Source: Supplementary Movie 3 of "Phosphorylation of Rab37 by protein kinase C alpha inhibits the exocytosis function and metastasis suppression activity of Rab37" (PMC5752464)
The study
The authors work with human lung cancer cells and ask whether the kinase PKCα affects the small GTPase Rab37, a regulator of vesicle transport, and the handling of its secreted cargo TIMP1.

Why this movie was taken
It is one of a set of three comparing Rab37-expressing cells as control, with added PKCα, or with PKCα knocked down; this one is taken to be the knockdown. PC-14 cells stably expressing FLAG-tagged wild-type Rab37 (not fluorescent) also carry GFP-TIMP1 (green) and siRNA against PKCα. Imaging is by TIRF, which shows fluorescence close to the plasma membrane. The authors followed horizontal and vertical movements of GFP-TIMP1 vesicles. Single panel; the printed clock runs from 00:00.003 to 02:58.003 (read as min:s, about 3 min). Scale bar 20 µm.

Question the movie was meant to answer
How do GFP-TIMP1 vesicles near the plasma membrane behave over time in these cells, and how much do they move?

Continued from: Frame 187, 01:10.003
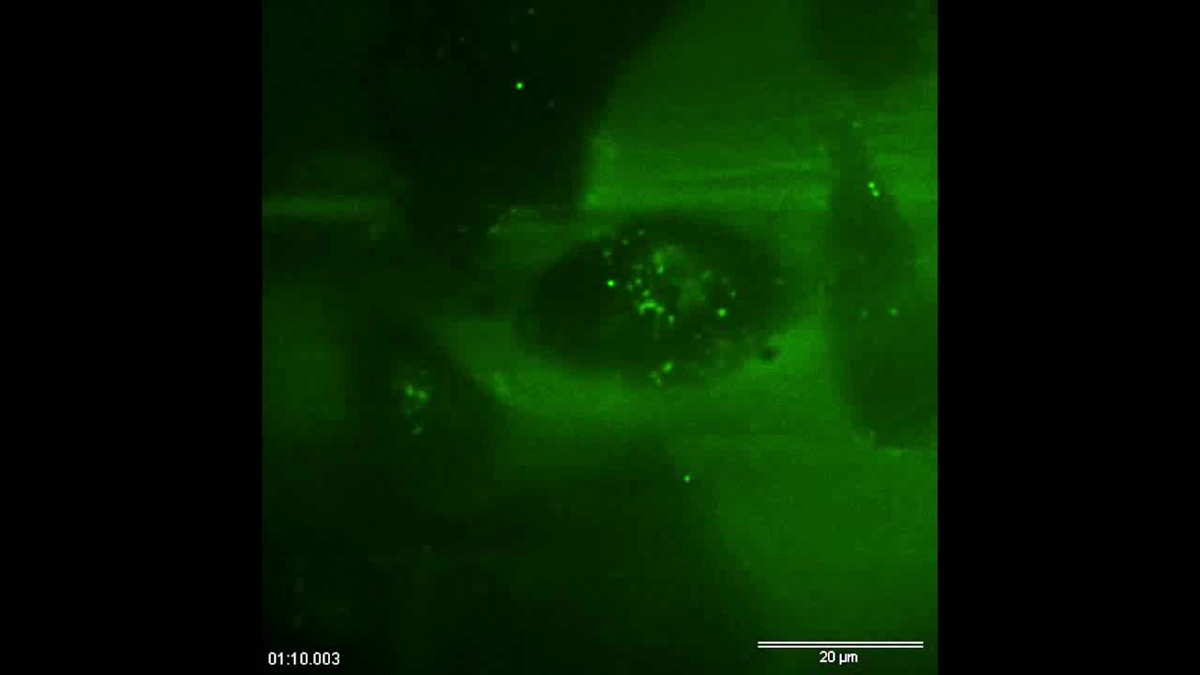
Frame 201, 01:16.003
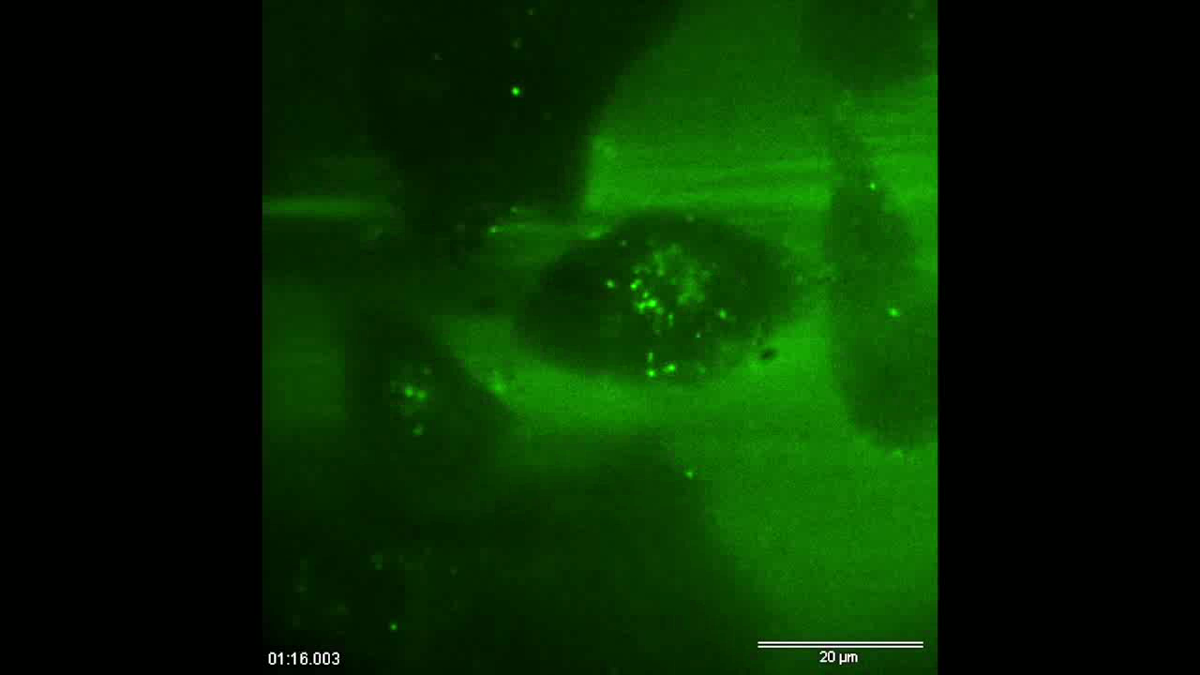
The cells split and separate TIMP1 carriers here more than they send any on long runs. At the central cell's lower margin, one vesicle brightens by 72 s as its neighbour dims. By 74 s it has resolved into two spots, and the inward one lies about 2 µm from its partner at 76 s. A carrier dividing, or one leaving a cluster at roughly 0.4 µm/s, fits equally well.

In the cell alongside, the recently resolved pair draws apart from about 1 to 2 µm. Its outer member fades by 74 s and is lost by 76 s although the field has brightened, with no visible release cloud. Lower in that cell, a carrier brightens in place, probably by approaching the membrane.

The upper cell's carrier still creeps, by about 0.8 µm. The central cell's vesicle on the narrow-end side of the cluster stays put but dims by 76 s, suggesting partial retreat while tethered. The inner ribbon also stays; its stronger signal at 76 s follows the whole-field brightening.

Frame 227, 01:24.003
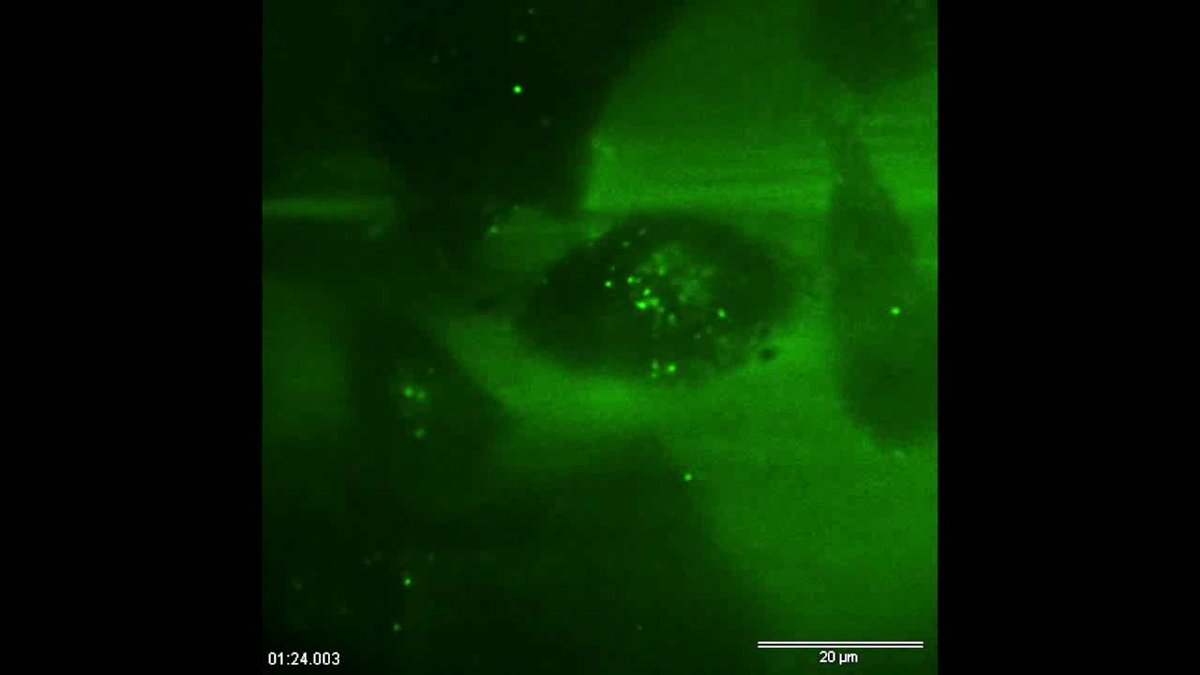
The cells hold most of their near-membrane TIMP1 carriers still over these 8 s while exchanging a few vertically. In the cell alongside, the surviving member of the separated pair fades from 78 s and is lost by 82 s, yet a carrier lower in the same cell stays bright through the field dimming. Retreat or unresolved fusion fits; no release cloud is visible. In the lower-left cell, a carrier absent at 82 s is bright at 84 s without any brightening of the field, probably by rising to the membrane, though a fast run is possible.

At the central cell's lower margin, the divided pair dims and ends about 1 µm apart, so its separation did not launch a sustained run; its neighbour stays put. Faint carriers gather along the upper margin by 80 s and remain. The vesicle on the narrow-end side of the cluster holds position, and the upper cell's carrier slows to roughly 0.4 µm over 8 s, consistent with tethering. The ribbon's weaker signal follows the field dimming.

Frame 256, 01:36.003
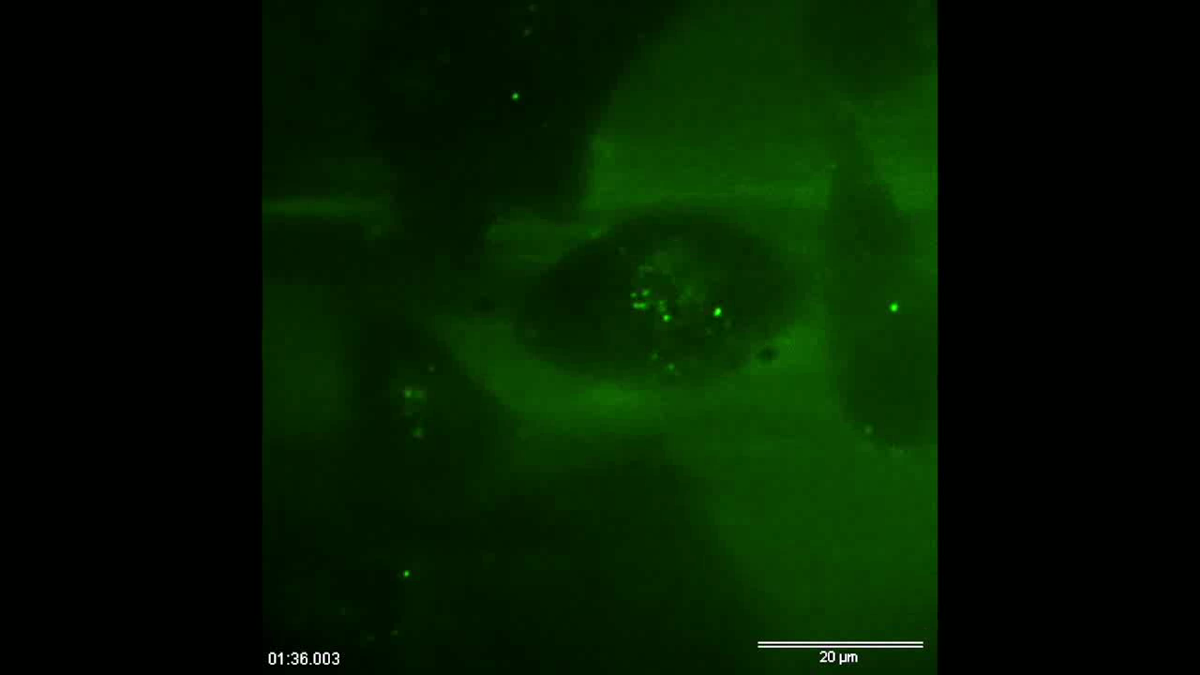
The cells keep a few TIMP1 carriers anchored near the membrane while exchanging others around them. In the central cell, one vesicle on the blunt-end side of the cluster shifts by only about 0.5 µm yet brightens by 94 s as the field dims, probably by settling closer to the membrane. A second brightens about 3 µm away at 88 s and is nearly gone by 90 s although the field has recovered, so a brief vertical visit is likely. The vesicle on the narrow-end side is lost from its place by 88 s, and the lower-margin pair stays but weakens.

In the cell alongside, one carrier also brightens almost in place. Below the central cell, a long-held vesicle disappears between 90 and 92 s with no visible release cloud; retreat or unresolved fusion both fit. The upper cell's carrier moves about 1.4 µm by 90 s, then partly reverses, consistent with tethering or bidirectional transport. In the lower-left cell, a fading carrier either returns or is replaced about 1 µm away at 96 s.

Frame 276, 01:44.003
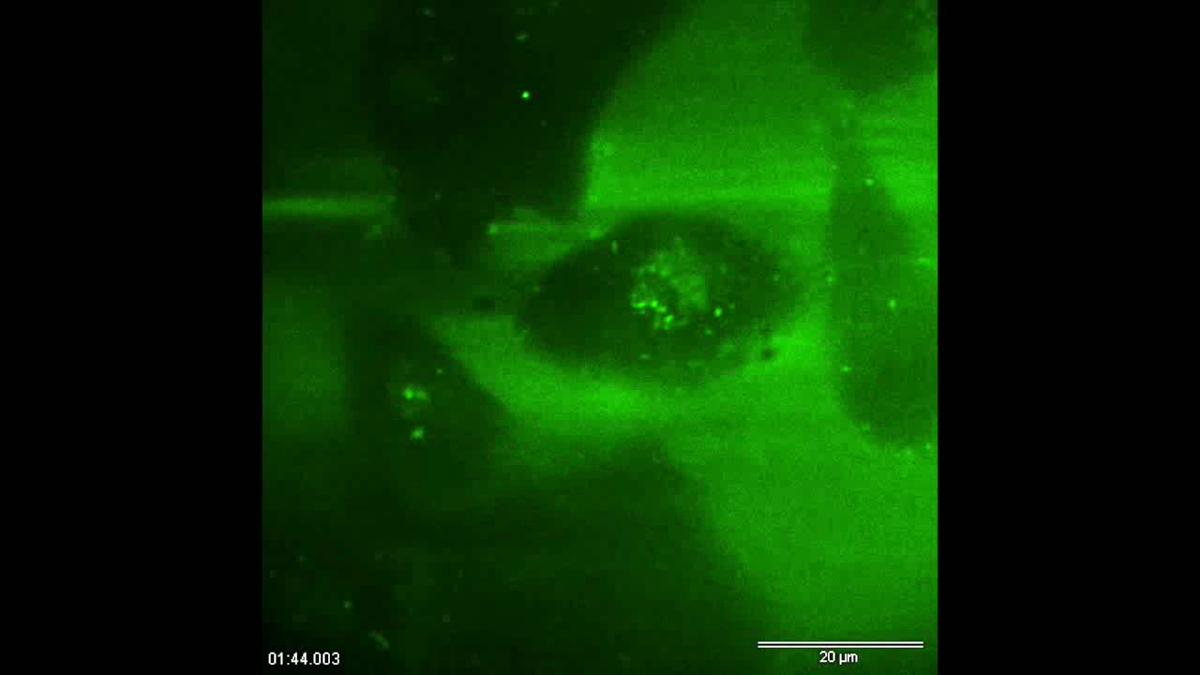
The cells withdraw or use up several near-membrane TIMP1 carriers that had been held for seconds, with little long travel. In the cell alongside, the brightest carrier shifts by less than 0.5 µm but dims by 104 s. The lower-left cell's vesicle weakens almost in place by 100 s and is gone by 104 s. The central cell's lower-margin group fades from 102 s. Vertical retreat fits all three, but unresolved fusion also does, since no release cloud is visible.

Beyond the central cell's persistent blunt-end vesicle, another carrier brightens at 100 s and is faint by 102 s, much like the visit at 88 s, so this zone may be revisited. The upper cell's carrier moves about 1.2 µm, mostly after 100 s, consistent with tethering broken by short transport.

The field brightens and grows grainier as the brightest vesicles dim, suggesting display rescaling, so the stronger ribbon and extra faint puncta are not evidence of new cargo.

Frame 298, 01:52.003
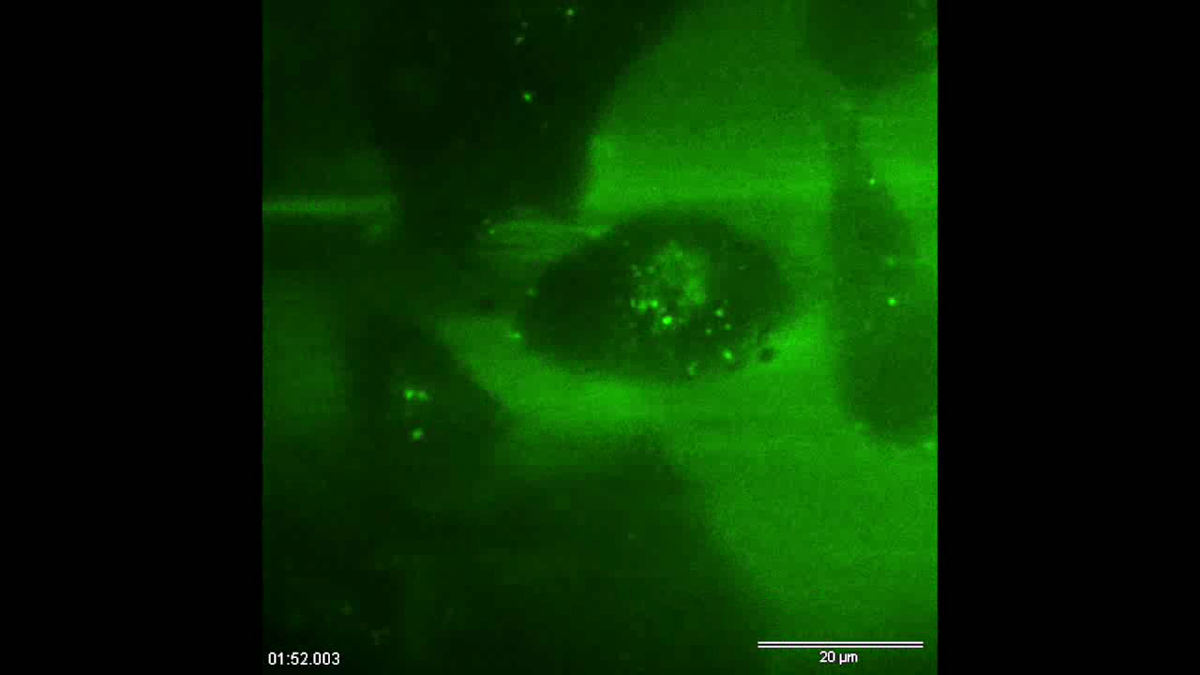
The central cell restocks the lower margin it had emptied: two TIMP1 carriers about 4 µm apart are visible there by 108 s and stand out at 112 s, even though the field has dimmed. Each shifts by less than about 1 µm, so they most likely rose toward the membrane and became tethered. Another spot appears by 108 s at the narrow-end margin and is still there at 112 s. These few-second holds still do not prove docking.

Other visits are shorter. A carrier about 3 µm from the ribbon, toward the blunt end, is bright at 108 s and gone by 110 s while the field stays bright. In the cell alongside, the lower carrier is lost between 106 and 108 s as the field brightens, yet a neighbour above it stays in place. No release cloud accompanies either loss, so retreat, fast sideways travel or unresolved fusion remain possible.

The upper cell's creeping carrier nearly stops, moving about 0.3 µm, while a different carrier becomes bright at 112 s in the same cell, about 12 µm away. Vertical exchange with brief holding again outweighs long runs.

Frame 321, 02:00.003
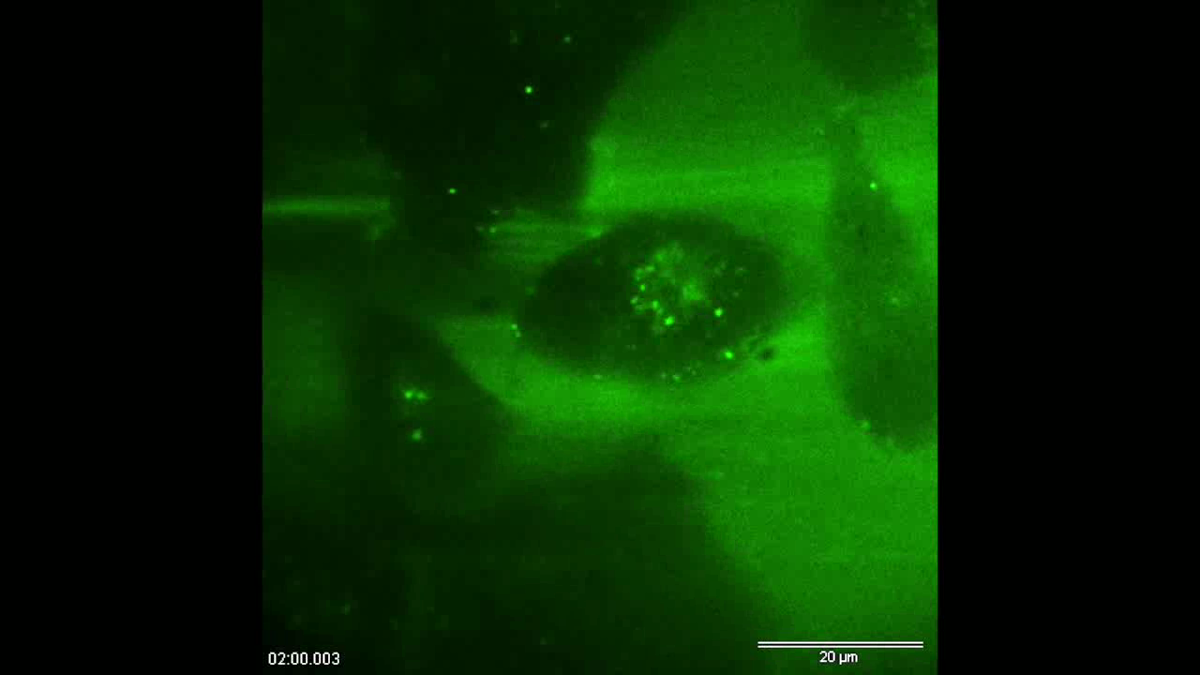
The cells release or withdraw some near-membrane TIMP1 carriers while holding others in place. In the cell alongside, the lower bright vesicle stays put through 116 s, dims by 118 s although the field has brightened, and leaves only a faint, broad patch by 120 s. That could be cargo spreading after fusion, but a carrier sinking out of focus looks the same. Its upper companion shifts only about 0.5 µm.

At the central cell's lower margin, one newly arrived carrier holds, but the other gives way from 114 s to several faint spots, probably a cluster separating or being replaced. Inside, small vesicles beside a persistent bright one are lost by 120 s, while puncta strengthen along the cluster's narrow-end side and a few faint ones appear toward the blunt end. Cargo is probably being redistributed around a stable centre.

The upper cell transports cargo over a longer distance: the carrier bright at 112 s moves about 3.3 µm in one direction by 120 s, dimmer on the way, at about 0.4 µm/s and slowing. This suits cytoskeletal transport slightly above the membrane. The older carrier there creeps about 0.9 µm, and a second carrier becomes bright at the cell's edge between 118 and 120 s, by vertical approach or a fast run.

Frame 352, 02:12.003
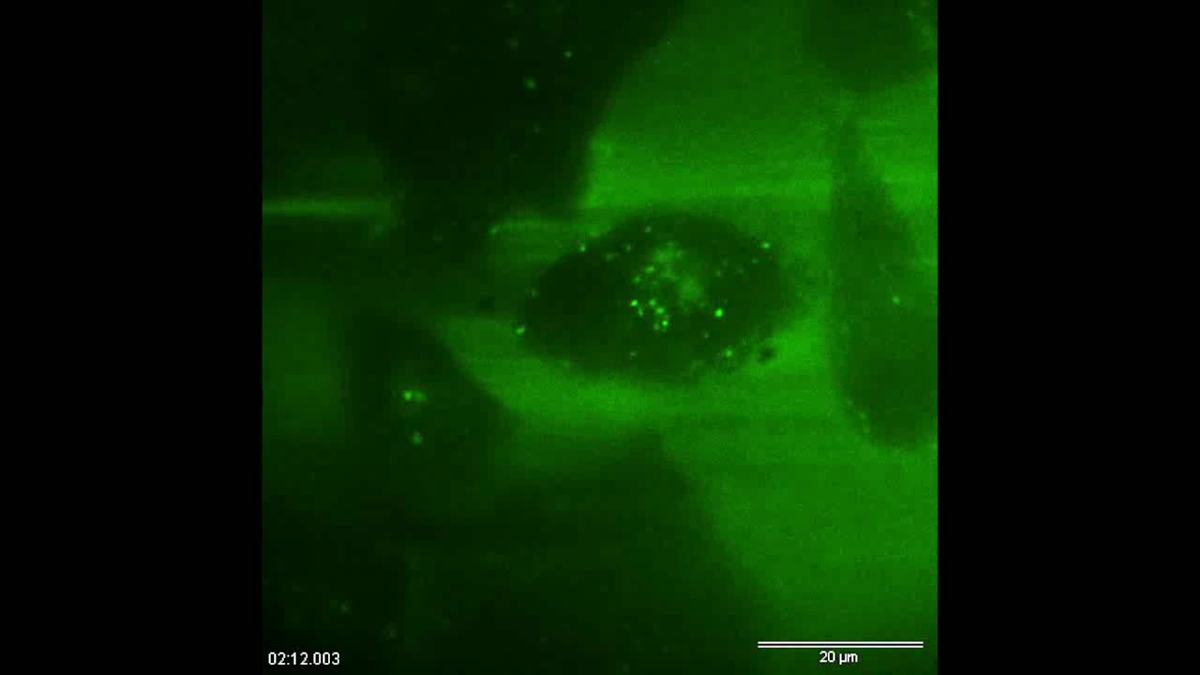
The central cell sends TIMP1 carriers back to its edge. Its bright lower-margin vesicle is lost by 122 s as the field brightens, but a spot returns at nearly the same place by 130 s, suggesting a return or refilling of a favoured site. Spots then stand out along the upper margin and at the narrow end by 130–132 s, although the field is no brighter than at 120 s. Toward the blunt end, a sequence of spots from 128 to 132 s could be one carrier moving outward about 3 µm, or separate vertical arrivals.

Inside, a bright vesicle gives way to several smaller ones by 132 s, probably a cluster loosening, while the blunt-end carrier and ribbon stay anchored.

In the cell alongside, the upper carrier is lost by 130 s without a release cloud. A compact spot reappears by 132 s where the faint patch was, so sinking and return now seems likelier there than fusion. The upper cell's second carrier fades by 122 s, another brief visit.

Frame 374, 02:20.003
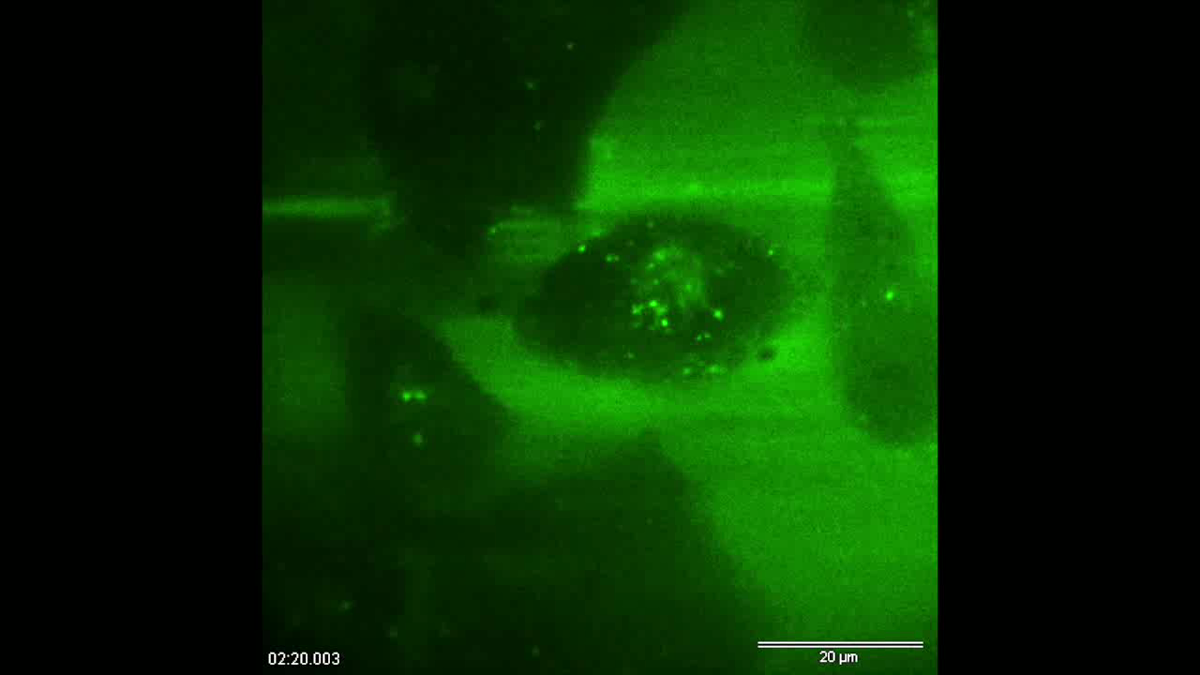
The cells again trade TIMP1 carriers vertically while their centres hold still. In the cell alongside, off the blunt end, the faint spot that had reappeared by 132 s is much brighter by 136 s, even as the field falls from its 134 s peak. It stays bright with about 1 µm of drift, so it probably rose to the membrane and was loosely tethered; this supports sinking and return over fusion.

In the central cell, the narrow-end margin spot is lost by 136 s without a visible release cloud. Near the blunt end, an upper-margin spot fades from 134 s despite the brighter field, and one returns about 1 µm away at 140 s, fitting bobbing or replacement. The lower-margin vesicle gives way by 134 s to a pair about 2 µm away; by 140 s the spots there are more spread out, through separation or fresh arrivals.

The blunt-end carrier barely moves, and the ribbon stays in place. The upper cell's carrier dims almost in place.

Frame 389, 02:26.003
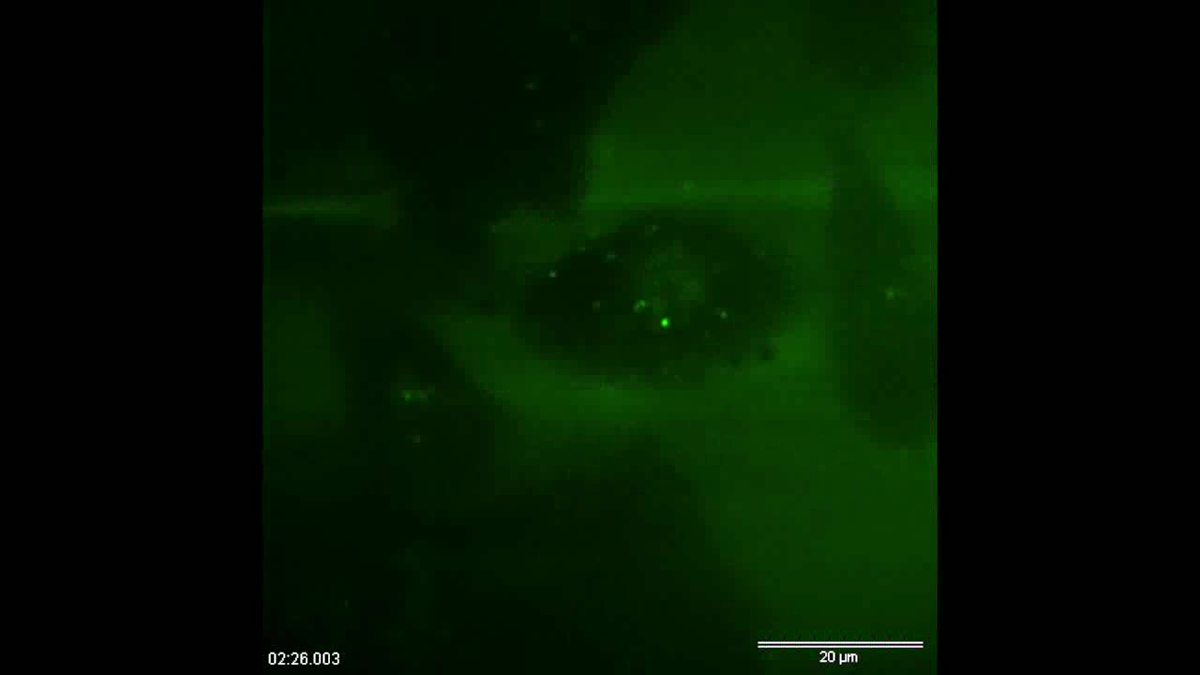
The central cell brings one inner TIMP1 carrier in and out of strong view while exchanging others at its edge. A vesicle on the lower rim of the cluster barely moves, yet far outshines its neighbours at 142 and 146 s, when the whole field is dark, and falls back between them at 144 s. It probably bobs toward and away from the membrane while tethered; because the display seems to rescale to the brightest signal, the neighbours' fading does not prove their loss.

At the narrow-end margin, a spot absent at 140 s is bright at 144 s and missing at 146 s, when two others stand out 6–9 µm away. Separate vertical arrivals fit best, though fast runs are possible. Farther along the upper margin, another vesicle holds within about 0.2 µm and dims only at 146 s, so brief visits and longer tethering occur on the same edge. At the blunt end, the upper-margin spot is gone by 144 s despite the bright field, without a visible release cloud.

The blunt-end carrier shifts about 0.7 µm. In the cell alongside, the recently risen carrier has dimmed and blurred in place by 144 s, probably sinking again. The upper and lower-left cells' carriers mostly hold position.

